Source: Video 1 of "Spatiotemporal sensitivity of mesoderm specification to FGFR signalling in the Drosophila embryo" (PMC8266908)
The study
The authors build a light-activated version of the FGF receptor Heartless (Opto-htl: membrane-anchored Heartless cytoplasmic domain fused to CRY2-mCherry). Blue 488 nm light makes CRY2 cluster, which is meant to switch the receptor on without ligand. They use it to vary the strength, place and timing of signalling in living embryos.

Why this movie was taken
It is part of the basic description of the tool. A twi::Gal4 > Opto-htl embryo, in which the mesodermal driver twi::Gal4 drives the construct, is scanned with a 561 nm laser, which excites mCherry. Red is the mCherry tag on Opto-htl. There is a single panel. Scans are 3 min apart, from stage 5 to the end of embryogenesis; no clock is printed. The scale bar label is upside down and appears to read 50 µm, so the image is probably flipped; the embryo's orientation is not stated.

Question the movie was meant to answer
Where in the embryo is Opto-htl seen, and how does its level change, if at all, as development proceeds?

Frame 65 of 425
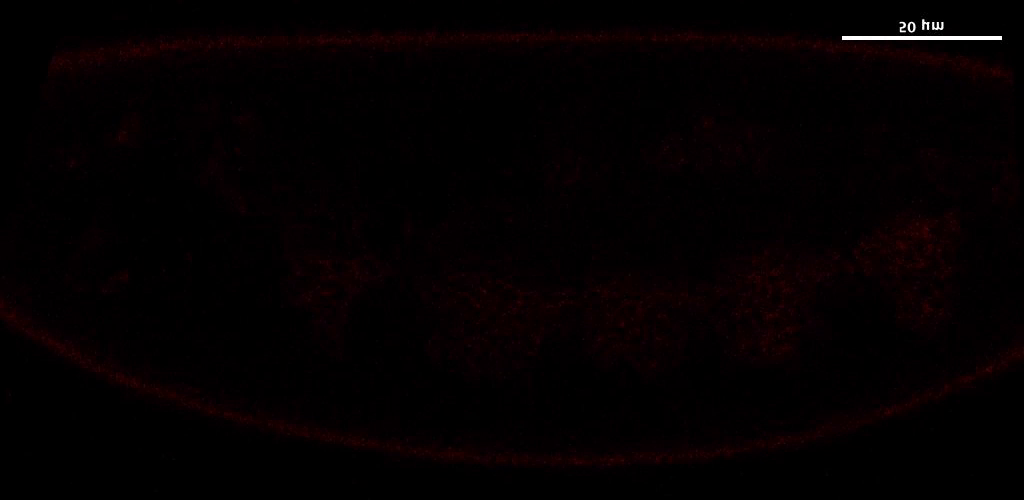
In the Drosophila embryo, Twist specifies the ventral mesoderm, which invaginates, spreads over the ectoderm and later forms body-wall muscle, gut muscle, heart and fat body. Heartless, an FGF receptor, normally drives that spreading and helps specify heart and some muscle precursors when the ligands Pyramus and Thisbe activate it. Opto-htl keeps only the receptor's cytoplasmic domain, anchored to the membrane and fused to CRY2-mCherry, so blue light should replace ligand. Scanning at 561 nm reads mCherry with little expected CRY2 activation, so this movie tests where the tool is present and whether its level holds, not signalling.

Opto-htl cannot be told from background in the first scans. It begins to rise in the presumed mesoderm by about frames 24–31 (1.2–1.5 h after a stage 5 start), first as a diffuse band, then as separate blocks by frames 43–54. The tool therefore probably becomes visible only after invagination, as the delay of Gal4 expression and mCherry maturation would cause. At frame 65, about 3.2 h and probably stages 10–11, about five blocks lie roughly 45 µm apart, joined by thin bridges, which fits segmentally organised mesoderm; their signal is about eight times the starting background. The dark notches between them may be ectodermal folds or tracheal pits. The mottled, partly netlike signal is compatible with cell membranes, though compression limits that reading. Fainter interior patches could be other mesoderm or yolk. The outer rim fades while the blocks brighten, so it is probably shell autofluorescence and should not be counted as Opto-htl.

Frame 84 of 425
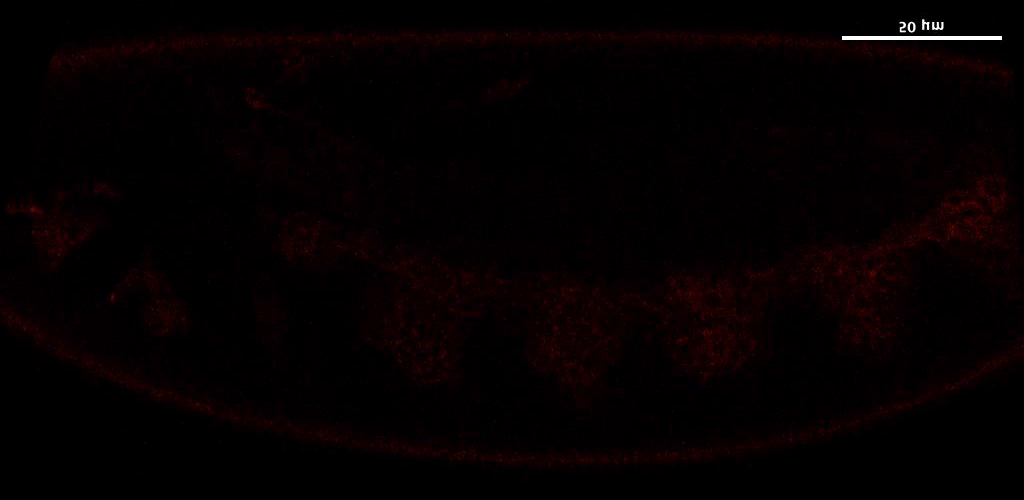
The mesodermal segments are shifting as a train along the embryo, probably because germ-band retraction is starting. Over about 57 min, neighbouring blocks each travel roughly 17–19 µm in the same direction with their spacing nearly unchanged, and another block enters behind them. Most of this comes after the first 10 min or so, with the steps growing larger. If the leading end is the head, the entering segment is coming around the posterior pole onto the ventral side. The faint patches across the yolk, which fade by about frame 76, may be dorsal germ-band mesoderm leaving the plane. Retraction is driven mainly by the ectoderm and amnioserosa, unlabelled here, so the mesoderm may be largely carried.

The blocks become narrower with deeper clefts, while their yolk-facing bridges form a more continuous strip, possibly gut-muscle precursors joining. Patches sharpen at the leading end, perhaps head mesoderm. Opto-htl in the labelled tissue becomes about 1.5 times brighter while the rim barely changes, suggesting accumulation, though focus could contribute. Signal surrounding dark cell centres strengthens the membrane reading.

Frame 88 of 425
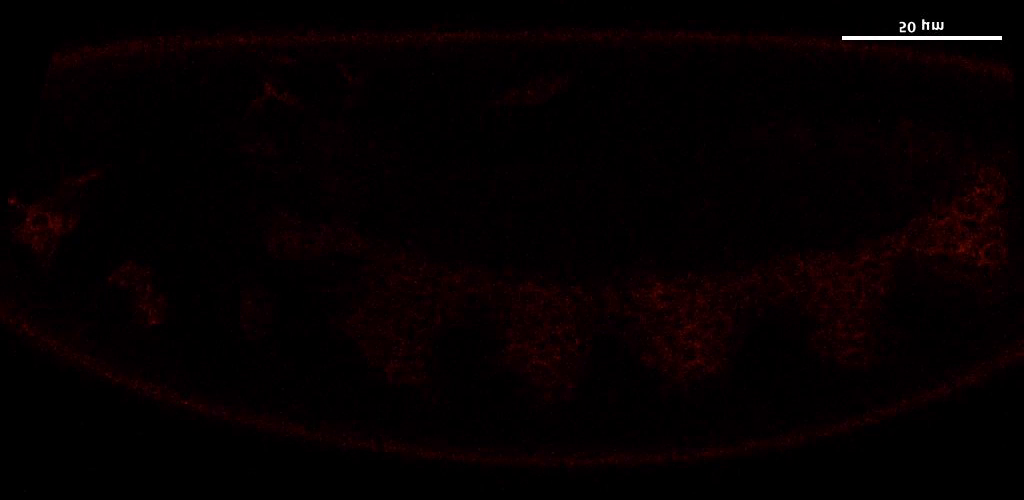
The germ band is probably still retracting, and the two sides of the embryo now move in opposite directions. The four central mesodermal blocks each move about 8 µm farther toward the presumed head, keeping their 43–50 µm spacing, while the leading patches move less, so the space between them narrows. Across the yolk, a small Opto-htl-positive patch moves about 8 µm the other way. This counterflow fits a U-shaped band unfolding around the posterior pole, and argues against whole-embryo drift. That patch could be dorsal germ-band mesoderm, though its identity is a guess.

The entering trailing cluster shows rings roughly 8–9 µm across, matching single mesodermal cells outlined by membrane Opto-htl. It looks slightly stronger while the leading block looks weaker, so focal depth is as likely as changed expression.

All the motion arrives at frame 88, after frames with the same grain, so scans are probably repeated and earlier frame-based times and onset estimates are uncertain.

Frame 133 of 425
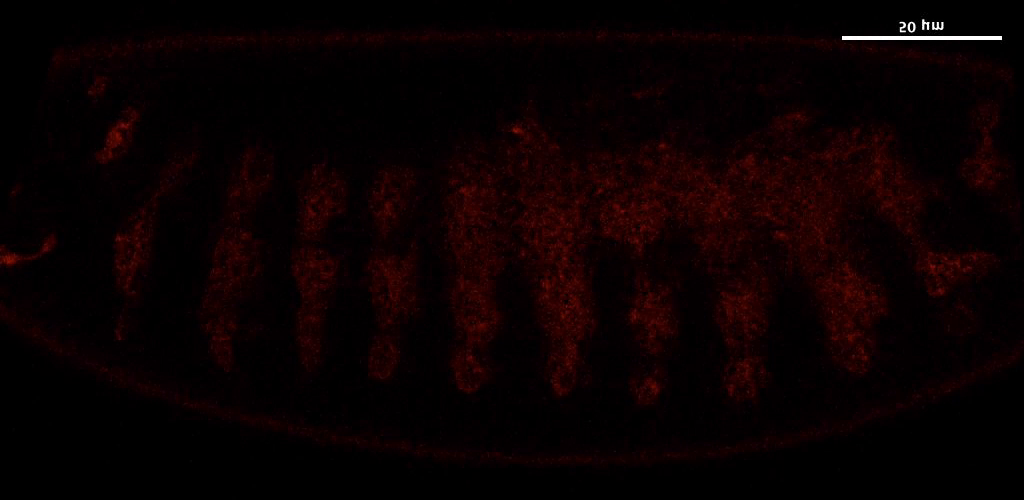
The germ band finishes retracting, and the mesoderm turns from a row of broad blocks into about nine narrow segmental columns. Up to about frame 114 the blocks move headward and close from roughly 46 to 27 µm apart, while reaching much farther dorsally. The small dorsal patch travels over 100 µm the other way to the posterior pole, as the tail end of the band should, which settles the orientation: head end leading, ventral side toward the columns' free tips. Known retraction combines segment shortening with dorsoventral elongation and lasts about 2 h, close to the 2 h between its visible start near frame 73 and the final spacing here.

Movement then slows and the columns pinch into dorsal, lateral and ventral clusters, clearest between frames 118 and 133. These are probably myoblasts gathering into muscle groups, though fusion is not resolved. The posterior sheet still joining columns may include gut muscle.

Opto-htl brightens by about two-thirds up to frame 106 while the rim stays nearly constant, pauses to about frame 118, then keeps rising more slowly. This suggests net accumulation, perhaps with Gal4 outlasting twist transcription, although cell packing could contribute.

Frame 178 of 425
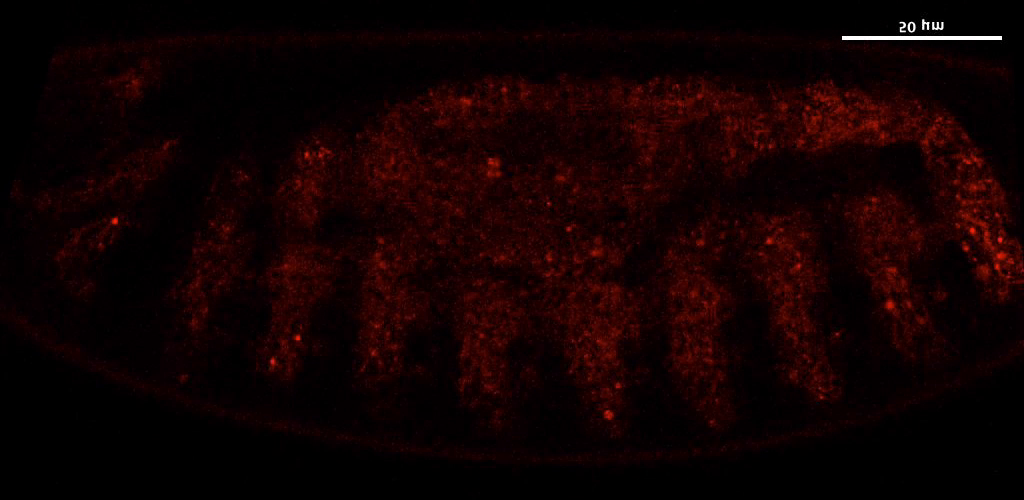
The mesoderm now spreads dorsally, probably as dorsal closure draws the body wall over the yolk. Rounded segmental clusters form first at the tail, by frames 148–163. They then merge into a strip whose raised ends advance from both head and tail sides, filling the mid-body dip between frames 171 and 178. Mid-body columns also reach about 10 µm farther ventrally, which argues against simple rolling. The strip may contain dorsal muscle and heart precursors, though gut muscle could contribute.

The posterior columns move about 15 µm tailward, and a gap separates them from the dorsal clusters. The earlier pinches largely fill in, so they were not stable divisions between muscle groups. Lengthwise streaks in posterior columns hint at elongating myotubes.

Opto-htl holds almost level between about frames 136 and 159, then becomes about 1.2 times brighter by frame 178 while the ventral rim stays constant. Bright spots up to about 3 µm also accumulate, strongest at the tail. They could be endosomes, mCherry-retaining lysosomes or macrophages; CRY2 clustering is possible, but they do not demonstrate signalling.

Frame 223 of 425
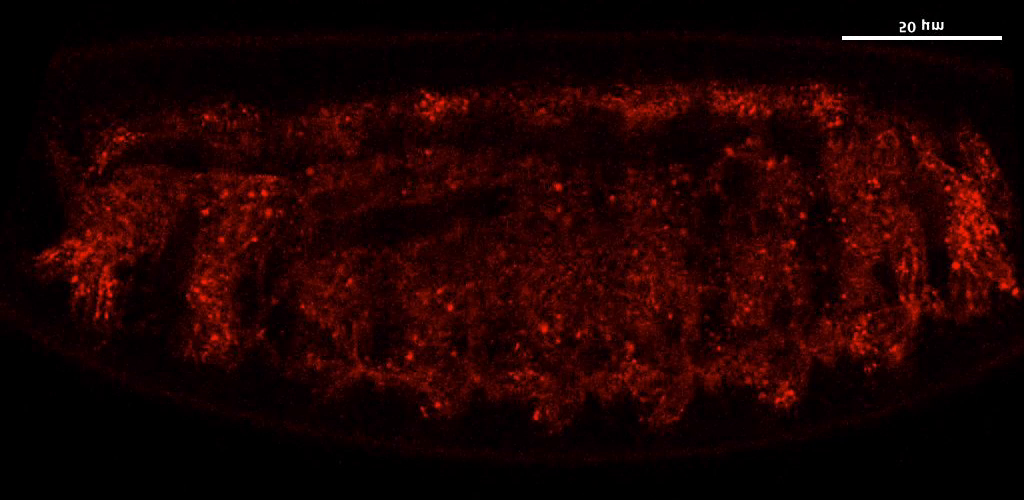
The mesoderm is separating into a thin dorsal strip and a nearly continuous lateral wall, probably the body-wall muscle pattern taking shape. The gap that began behind the dorsal clusters opens progressively headward and runs almost the full length by frame 208. The strip then carries brighter clumps roughly 30–35 µm apart, close to the column spacing, so it keeps a segmental pattern. Dorsal muscles are likely, with heart cells possible.

From about frame 201, the clefts between lateral columns fill and their ventral ends become bridged. Myotubes reaching toward segment-border tendon cells would do this, and streaks in the thoracic and tail columns support elongation, though no attachment or fusion is resolved.

All columns slide headward, front ones by about 25–30 µm and rear ones by under 10. A round unlabelled structure ahead of them travels the same way, about 20 µm from frame 193, until it leaves the imaged field. This gradient fits head involution.

Opto-htl brightens further, about 1.6-fold, and spots multiply, without a matching rise in the rim. The tool therefore persists as muscle forms, although deeper focus or packing may contribute.

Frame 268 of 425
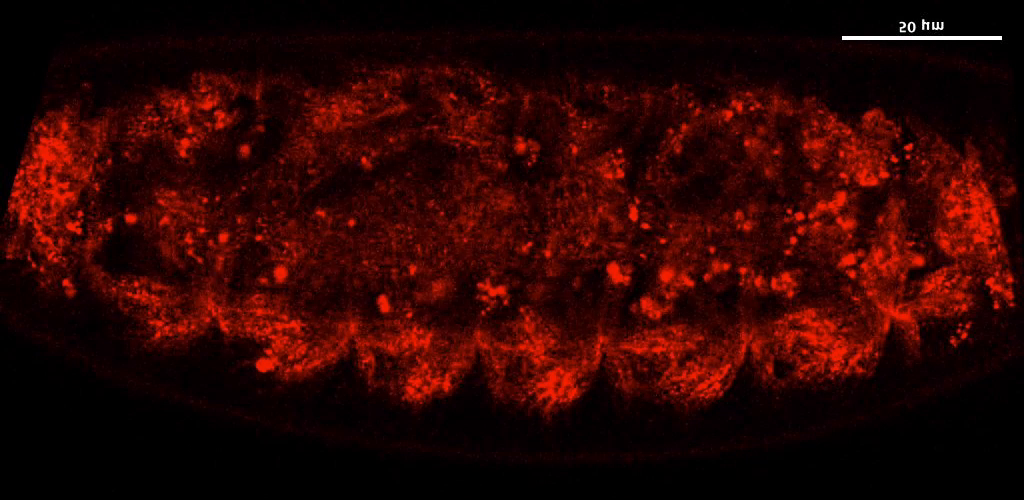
Body-wall muscle appears to be anchoring at segment borders. From about frames 238–245, streaked Opto-htl-positive tissue forms ventral bellies that taper into bright nodes between segments, most sharply in the star-like convergence near the tail. This fits myotubes meeting at tendon cells, which are unlabelled, so attachment is inferred and contraction is not shown.

The trunk lengthens headward. The front thoracic column moves about 50 µm while the tail node shifts under 10, and neighbouring nodes spread from roughly 38 to 43 µm apart by frame 268. Head involution probably continues, with segments stretching rather than merely sliding.

The dorsal clumps are sharply segmental at frame 231, then the strip loses its identity by frame 245. Dorsal muscle may have left the plane. A dark rounded area with labelled edges toward the tail could be gut bounded by visceral muscle.

Opto-htl strengthens in ventral muscle against a steady rim. Spots also give way to blobs of about 5–7 µm, often clustered, making cargo-filled macrophages more plausible than single endosomes, though fat-body inclusions remain possible.

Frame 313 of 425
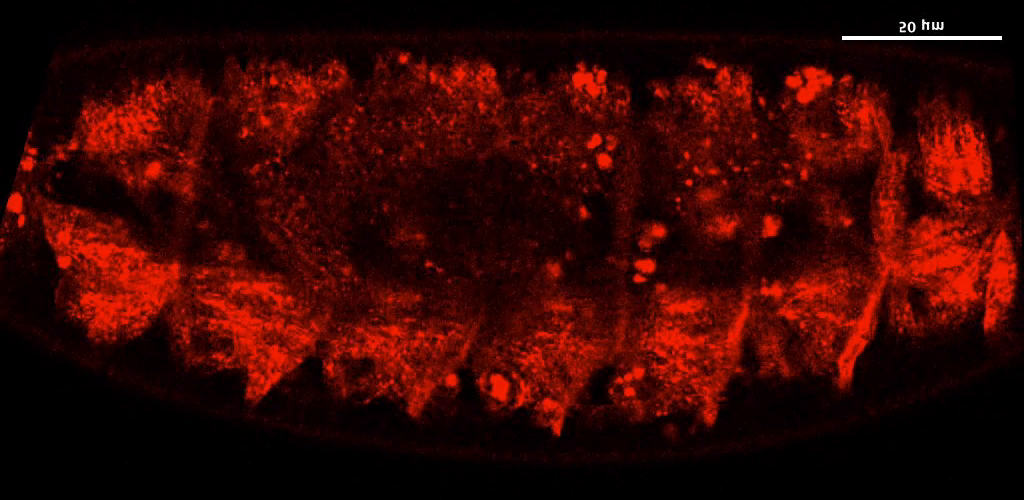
Body-wall muscle now reads as distinct dorsal and ventral groups, probably because the contracting embryo rolled or shifted to expose another muscle layer. The switch falls between frames 283 and 291 and then largely holds, too abrupt for growth alone, and this nominal stage 17 is when muscles are known to be active. Lengthwise and oblique fibres fill ventral fields with pointed tips, while segmental dorsal blocks reappear, supporting the idea that dorsal muscle had only left the plane.

Narrow straps run dorsoventrally between segments, most clearly near the tail, where one grows out of the star-like node from frame 275. They fit segment-border muscles, so the earlier "nodes" were probably partly these fibres rather than tendon attachments alone.

Segment spacing stays near 42 µm, so stretching has mostly stopped. Bright blobs regroup along the dorsal and ventral margins, as mobile or fluid-carried macrophages would. Opto-htl remains strong in muscle, but the brightening at the switch may reflect depth.

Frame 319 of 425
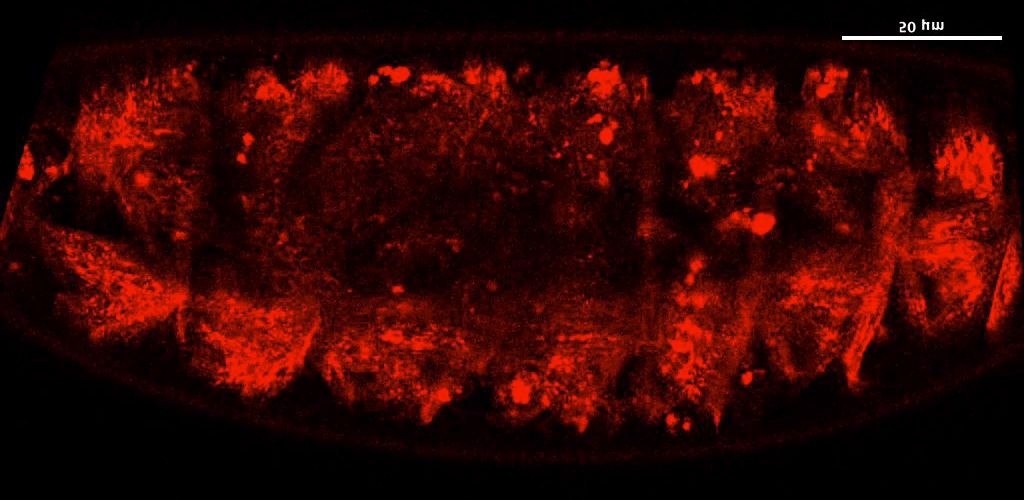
The body-wall muscles are probably twitching, displacing different segments by different amounts. All the change comes in one step between frames 315 and 316, with near-identical frames on either side, so this samples two postures and cannot show a contraction wave or its direction. Mid-body ventral muscle tips shift about 5–8 µm tailward, while the segment-border strap near the tail moves only about 3 µm. That uneven shift argues against pure drift, though some rolling is likely. At the head end, the first ventral muscle field narrows to a wedge as its neighbour becomes compact and rounded, which fits changed muscle shape or a different depth.

Some Opto-htl-rich blobs move with the muscle, such as the large one at the mid-ventral margin, while several in the interior vanish and others appear. The first are probably held in tissue; the rest may be carried by body fluid or cross the focal plane.

Opto-htl stays strong in muscle. Local gains and losses go both ways, so they do not indicate changed expression.

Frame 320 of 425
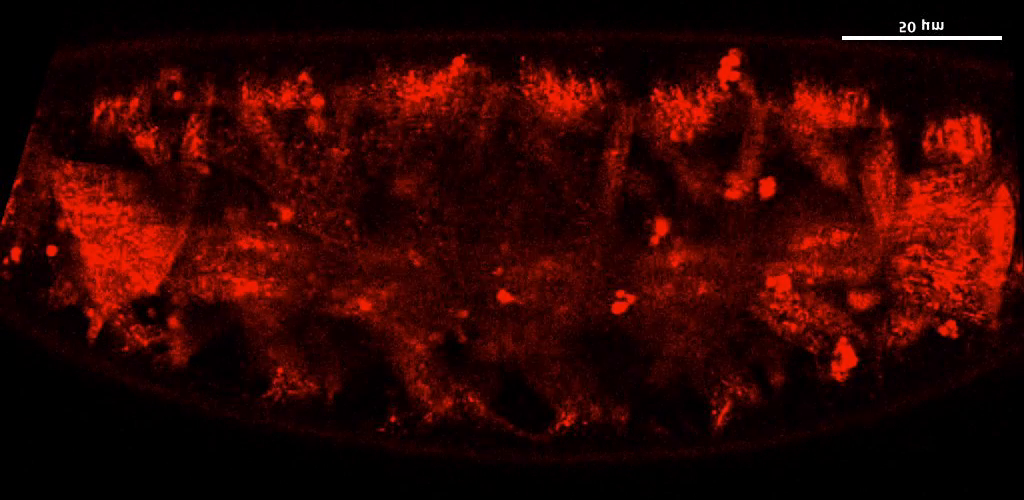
The late embryo has probably twitched and rolled inside its shell, carrying a different set of body-wall muscles into the optical plane. In one step, far too fast for growth, the mid-body ventral muscle fields give way to fainter lengthwise bands and small ventral remnants, while compact dorsal blocks and dorsoventral straps stand out at several segment borders. The shell outline stays put, so the whole egg did not move. Blocks remain about 42 µm apart, which argues against lasting shortening of the trunk.

Near the head, a broad, straight-edged triangular muscle field now sits roughly 15 µm dorsal of the earlier wedge; whether it is the same muscle is unclear. Dorsal blocks shift slightly ventrally instead, so rolling alone is insufficient, and bending, contraction or a depth change probably contributes.

The large mid-ventral blob can no longer be matched, weakening my suggestion that it was held in tissue. Opto-htl remains in muscle; its mid-ventral loss and tail gain reflect which tissue is sampled, not altered expression.

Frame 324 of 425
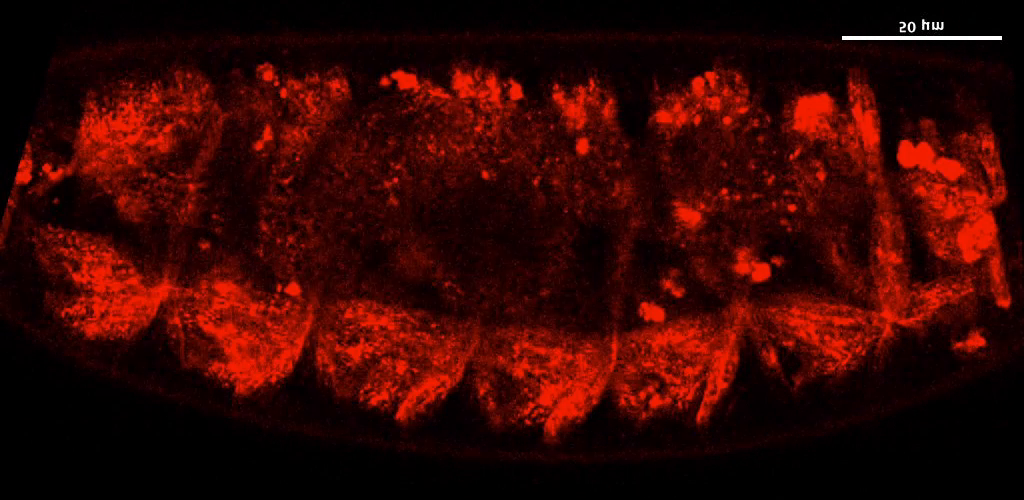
The embryo has probably twitched or rolled again, bringing its ventral body-wall muscles back into the optical plane. The previous posture and this one are two successive scans, so how long either was held is unknown; the shell stays put between them. This return of bright ventral muscle so soon supports the reading that its loss at frame 320 came from movement, not from loss of muscle or of Opto-htl.

The ventral muscles form a regular series of fibrous fields converging at segment borders about 40–50 µm apart, and several send a short oblique strap ventrally from their tailward corner. This fits muscles sharing border attachment sites, although tendon cells remain unlabelled. Near the tail, a dorsoventral strap now runs for almost 80 µm to one of these convergence points, supporting its identity as a muscle fibre.

The head-end triangle gives way to separate dorsal and ventral fields, whose correspondence to it is unclear. A dim rounded mid-body region, bordered by speckles, may be gut. Blob clusters are rearranged too much to track individually.

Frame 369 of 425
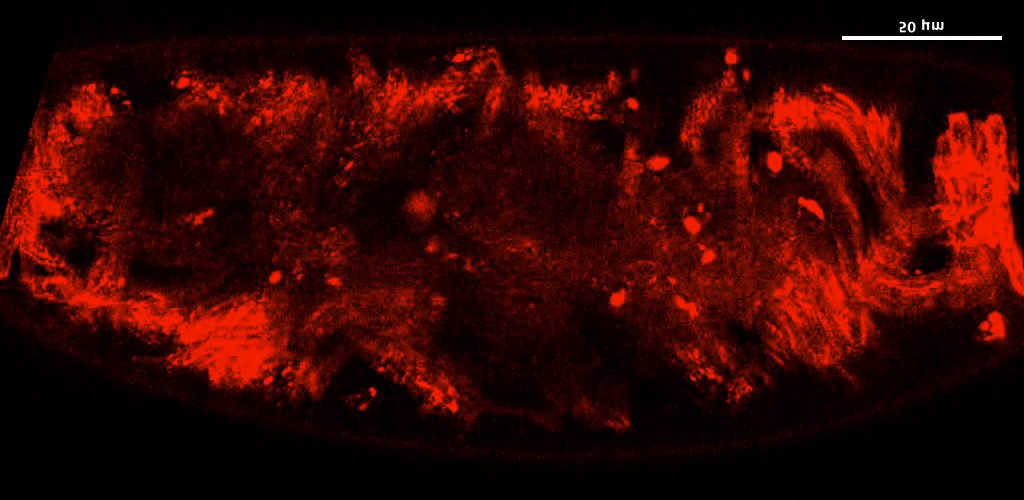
The late embryo is alternating between body postures, probably by twitching and rolling inside a shell that stays put. The ventral muscle posture gives way at frame 331 to a continuous dorsal band and thin ventral strip. It returns at frame 335 and is almost the same through frame 343. At frame 350 a broad head-end field and ragged ventral muscles interrupt it, and by frame 354 it is back. A comparable dorsal band appears at frames 358 and 361, again with a dark oval about 50 µm across toward the head. The oval may be brain, since gut should carry its own labelled muscle rim, but that is a guess. Such returns argue against progressive drift or remodelling.

Near the tail, about four parallel dorsoventral fibres, each roughly 5 µm wide, separate most clearly at frame 347. Their number and orientation fit the four lateral transverse muscles known in each abdominal half-segment (PMC3002276), distinct from the single segment-border strap ahead of them.

By frame 369 the ventral series is broken and fibres arc near the tail, suggesting local contraction or bending, though movement during the scan could distort them. Opto-htl remains strong in muscle, with no consistent trend beyond which tissue is sampled.

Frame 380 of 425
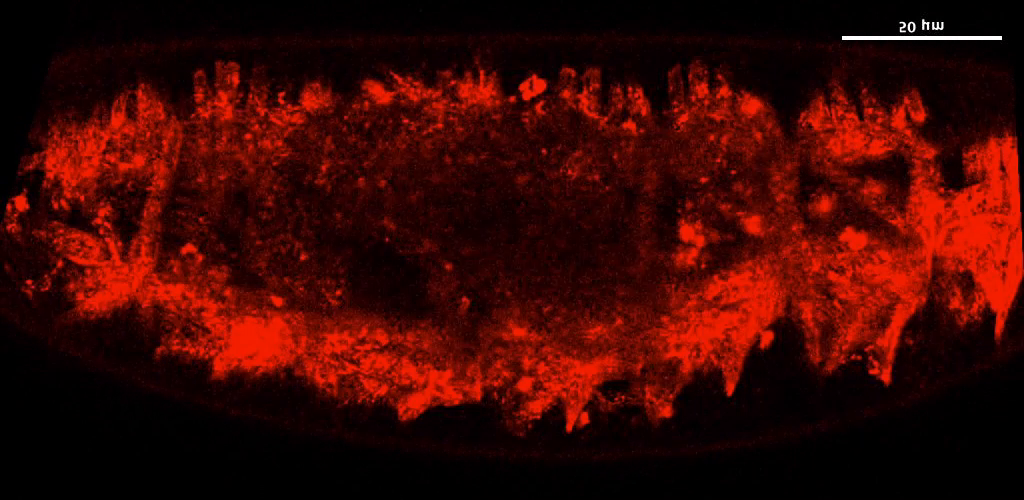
The late embryo keeps rolling and bending inside its stationary shell, showing a new posture in each of three successive scans, so how long each is held is unknown. By frame 373 the dorsal muscle band and the dark headward oval, perhaps brain or gut, return. Short parallel fibres then line the ventral edge in repeated groups, roughly 45–50 µm apart by frame 376. By frame 380 the tapered ventral muscle fields are back, and similar fibre groups appear at the dorsal edge instead.

These are probably lateral transverse muscles, which are known to lie between the dorsal and ventral muscles. Their switch from one edge to the other fits the body turning about its long axis, although it is uncertain whether the same fibres are seen each time.

Bending or contraction is also likely: at frame 376 the dorsal wall dips inward by about 20 µm toward the tail, then recovers. The arcing fibres of frame 369 are gone by frame 373, so they reflected a passing posture or scan distortion. Opto-htl stays strong in each muscle group as it enters the plane, giving no evidence of changed expression.

